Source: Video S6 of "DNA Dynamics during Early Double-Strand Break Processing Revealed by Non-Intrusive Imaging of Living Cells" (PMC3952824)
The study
The authors label short DNA sites (INT) in living budding yeast with fluorescent ParB proteins, which gather at the site to form a visible spot. They cut chromosome III at the MAT locus with galactose-induced HO endonuclease and follow DNA end processing and movement of the nearby DNA in single cells.

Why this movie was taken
It is an example of the live streams used to track the INT2 site, inserted 3.4 kb from the HO cut site. The cells are yku70 mutants, which lack the yKu70 protein that helps protect broken DNA ends, and are uncut; uncut controls were kept in medium without galactose. The single grey panel shows ParB2-GFP, which binds INT2 and may also be present unbound in the cell. Spinning-disk confocal, one 2D plane; the methods give stacks of 50 frames of 200 ms, and this file has 50 frames, but no clock is printed. Scale bar 2 µm.

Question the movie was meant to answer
Where is the GFP signal in these mutant cells, and how does any labelled spot move over a short time when no break is induced?

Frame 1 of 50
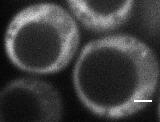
These budding yeast each carry INT2 on chromosome III, 3.4 kb from the HO site at MAT. ParB2-GFP binds INT2 and accumulates there, so one locus becomes a spot above a pool of unbound protein. Chromatin normally jiggles by thermal and ATP-dependent motion, restrained by the chromosome's own length and by its centromere and telomere attachments. yKu70 helps anchor telomeres and protects broken ends, but without galactose HO should stay off, so this stream probes baseline movement of intact DNA in the mutant.

Most of the ParB2-GFP is now spread through the cytoplasm, squeezed into a rim around a large compartment that excludes it. That compartment, 5 to 7 µm across in the two most complete cells, is far too big for a haploid nucleus of about 2 µm and is almost certainly the vacuole. In the larger cell, a compact spot sits in the thick part of the rim, at the edge of a smoother, dimmer zone that is probably the nucleus pushed aside by the vacuole. This spot is the best candidate for INT2. The neighbouring cell has a similar dim zone holding only a faint patch; its locus may lie outside the focal plane. One frame cannot reveal motion.

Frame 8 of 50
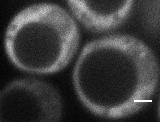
INT2 in the larger cell appears to be jiggling in place rather than travelling. The ParB2-GFP spot stays at the same edge of the presumed nucleus, shifting back and forth by about 0.2 µm or less over roughly 1.4 s if frames are 200 ms apart. The cell outline and vacuole hold still, so whole-cell drift is unlikely, although shifts this small approach the precision of reading a noisy spot by eye. In other yeast work, intact loci make similar small, constrained steps, because the chromatin chain and its attachments pull each segment back.

The spot is fainter now while the surrounding ParB2-GFP pool is little changed, so the locus has probably moved slightly out of the focal plane; bleaching or noise could contribute. In the neighbouring cell, the faint patch fades and returns at nearly the same place before weakening again. That fits a locus hovering near the edge of focus, but it remains too weak to identify securely.

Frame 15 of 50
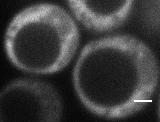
INT2 in the larger cell is still confined, but it now explores further than in the first second or so. The ParB2-GFP spot drops to roughly half its frame 8 brightness in frames 9 and 10, recovers by frame 11, then shifts about 0.4 µm toward the vacuole by frame 15, staying at the same end of the presumed nucleus. Recovery makes bleaching an unlikely main cause of the fading. Small movements in and out of the focal plane fit better, though noise also changes the contrast.

In the neighbouring cell, the patch is almost lost around frames 8 to 10. It re-emerges inside the dim zone at frame 11 and remains visible to frame 15, by then about 0.5 µm from where it lay in frame 5 and nearer the thick, bright cytoplasm. This is probably the same INT2 locus, which moved partly while too faint to follow. Both cells and their vacuoles stay put, so the motion is probably local chromatin motion within the nucleus, or slight movement of the nucleus itself. The larger cell's locus shows no sustained travel, as expected for tethered, intact DNA, but one plane misses vertical movement.

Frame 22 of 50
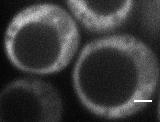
INT2 in the larger cell crosses the width of its tethered territory and comes part of the way back. From its place near the vacuole at frame 15, its ParB2-GFP spot jumps about 0.3 µm toward the cell periphery within one frame and is about 0.5 µm away by frame 19. It has recovered some 0.35 µm of that by frame 21, then dims at frame 22 until it barely exceeds the noise. The vacuole and cell outline stay fixed, so the locus, or the nucleus carrying it, moved. This out-and-back step fits random chromatin motion with elastic recoil, and the dimming probably reflects a small vertical step out of focus.

The neighbouring cell does the opposite: its spot brightens, is clearest around frame 18, remains visible through frame 22, and stays within about 0.2 to 0.3 µm. That makes it a convincing INT2 locus. Both cells are uncut yku70 mutants, so the difference probably reflects chance, cell-cycle stage or nuclear position. Without wild-type cells, neither range can be credited to losing yKu70.

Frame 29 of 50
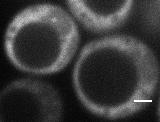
INT2 stays tethered in both cells over this further 1.4 s or so, assuming 200 ms frames. In the smaller cell, the ParB2-GFP spot dims briefly at frame 23, is sharp again by frame 24 and ends about 0.15 to 0.2 µm from where it was at frame 22, still inside the dim presumed nucleus. Small steps without net travel fit a chromatin segment pulled back by its neighbours and attachments.

In the larger cell, the spot is weak in frames 23 and 24, then stands clear of the noise in frames 25 to 27, about 0.3 µm from its frame 23 position and closer to the strand of cytoplasm at that end of the presumed nucleus. By frame 28 it has stepped back and is fading, and at frame 29 it can no longer be told from the pool. This return supports a locus hovering at the edge of focus, rather than ParB2-GFP having come off the DNA.

The vacuoles and cell outlines hold still, so whole-cell drift does not explain these steps. The unbound pool has dimmed by roughly 10 to 15% since the first frame; that modest bleaching may make the larger cell's spot harder to see, but cannot make a spot fade and return.

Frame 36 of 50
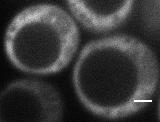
INT2 in the smaller cell dims and recovers in nearly the same place, as expected for intact DNA on a short tether. Its ParB2-GFP spot, sharp at frame 29, falls to a little over half its brightness one frame later and shifts about 0.2 µm. It recovers over frames 31 and 32, dips slightly at frame 33, and is compact again by frames 34 to 36. Its whole excursion stays within about 0.3 µm and it ends within 0.1 µm of where it began. A dip this abrupt needs only a small vertical step if the locus already sat near the edge of focus; fast movement during the exposure, which smears the spot, could contribute. Release and reassembly of much of the ParB2-GFP cluster at the same spot seems less likely.

Within the dim presumed nucleus the locus sits on the side facing the thick, bright cytoplasm, but still roughly 0.8 µm from it. Nothing here shows it held at the nuclear edge, though one plane without an envelope marker cannot exclude contact above or below.

The larger cell shows no convincing spot, so its locus is probably still out of focus.

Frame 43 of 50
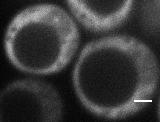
INT2 in the smaller cell is still moving within a small tethered territory, now edging away from the bright cytoplasm. Its ParB2-GFP spot dims and blurs at frame 37, returns at frame 38, and holds nearly still until frame 39. At frame 40 it dims again and shifts about 0.2 µm toward the cell periphery, and by frame 41 it has stepped deeper into the dim presumed nucleus. It backs up about 0.2 µm at frame 42 and ends compact at frame 43, about 0.3 µm from its frame 36 position. The vacuole and cell outline stay fixed, so this is probably chromatin motion, although slight movement of the nucleus could contribute.

The repeated dimming, each time followed by quick recovery nearby, again fits a locus bobbing near the edge of the focal plane. Its freedom to step either way shows that it was not firmly held at one place. This range is similar to that of the last few seconds and to the larger cell's steps, so nothing suggests that the tether has changed.

The larger cell still shows no secure spot, so its locus probably remains out of focus.

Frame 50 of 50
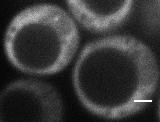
INT2 in the smaller cell swings outward and then inward again, the clearest out-and-back step this locus has made. Its ParB2-GFP spot holds through frame 44, steps about 0.25 µm toward the bright cytoplasm at frame 45, and by frames 47 to 49 is nearer the cell periphery as well, about 0.3 µm from where it started. It weakens slightly there and returns by frame 50 to within roughly 0.1 µm of its frame 43 position. The vacuole and outline stay fixed, so this is probably chromatin pulled back by its own chain and attachments, although random reversal or slight nuclear movement could look the same.

Since it became secure around frame 16, this uncut locus has stayed within about 0.5 µm in each direction. Adding the faint early patch widens that to about 1.0 by 0.6 µm and leaves the locus about 0.4 µm from its first position, so over 10 s it also crept slowly toward the bright cytoplasm. That is still well within the dim zone, about 2.5 to 3 µm across. In other work, the MAT locus likewise explores a small part of the yeast nucleus (PMC4552938). Most ParB2-GFP remains unbound in the cytoplasm. The larger cell still shows no secure spot, so the sample is too small to say whether losing yKu70 alters baseline movement.

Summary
In these uncut yku70 cells, ParB2-GFP gathers on INT2 and makes one chromosome III locus visible above unbound protein. Thermal and ATP-dependent forces jostle chromatin, while the chain and its attachments limit its travel.

Times assume 200 ms frames. The larger cell's INT2 spot was clear at 0 s, dimmed at 1.6 to 1.8 s and returned by 2.0 s. It shifted 0.4 µm toward the vacuole by 2.8 s, about 0.5 µm back toward the cell periphery by 3.6 s, and partly returned by 4.0 s. It dimmed from 4.2 s, stood clear again at 4.8 to 5.2 s about 0.3 µm away, and was not secure afterwards, probably because the locus left focus, with modest bleaching making it harder to see.

The smaller cell's locus began as a faint patch, was almost lost around 1.4 to 1.8 s, and was convincing from about 3 s, by then about 0.5 µm nearer the bright cytoplasm. It dimmed briefly at 4.4, 5.8, 7.2 and 7.8 s, moved about 0.3 µm inward by 8.4 s, then swung outward and back by 9.8 s. Vacuoles and cell outlines stayed put, so the motion is probably of chromatin, perhaps with slight movement of the nucleus.

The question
The movie answers the question partly. Most ParB2-GFP is unbound in the cytoplasm around large vacuoles, with a dimmer pool in the presumed nucleus. A spot is seen in that nucleus or at its edge in two cells: the larger in frames 1, 15 and 26, the smaller in frames 18, 29, 36 and 50. Both loci make short, irregular steps. The larger cell's stays within about 0.5 µm while visible. The smaller cell's covers about 0.5 µm once secure, or up to 1 µm if the faint early patch is the same locus, with a slow shift toward one side of the nucleus. Such small territories agree with other tracking of the MAT locus (PMC4552938).

The smaller cell gives the better track, but its spot still fades at times. One plane, no nuclear marker, low contrast and 10 s of recording prevent a reliable measure of confinement. The study's example of an uncut wild-type cell roams over a similar 0.6 to 0.7 µm, but one or two cells of each kind cannot show what yKu70 loss changes, and this movie contains no break.

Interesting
1. The presumed nucleus holds less ParB2-GFP than the cytoplasm in both complete cells, about 60 to 70% as bright as the brightest cytoplasm. Nuclear entry may be limited, leaving less protein to load onto INT2 but also a darker background for the spot. I am moderately sure, because the compartment is unmarked. A nuclear-envelope marker, and a version carrying a nuclear import signal, would test this.

2. The vacuoles are about 5.3 and 6.6 µm across and appear to press the nucleus into a narrow space. Crowding could limit how far chromatin or the nucleus can move. The large vacuoles are clear; any effect on INT2 is a guess. Tracking INT2 and a nuclear marker in 3D, in cells with small and large vacuoles, would test it.

3. The smaller cell's locus repeatedly dims for a frame or so and recovers nearby. Vertical motion is likelier than repeated loss of ParB2-GFP, and I am fairly sure of that. Fast 3D imaging would separate them, and photobleaching the spot would measure how quickly bound protein exchanges.

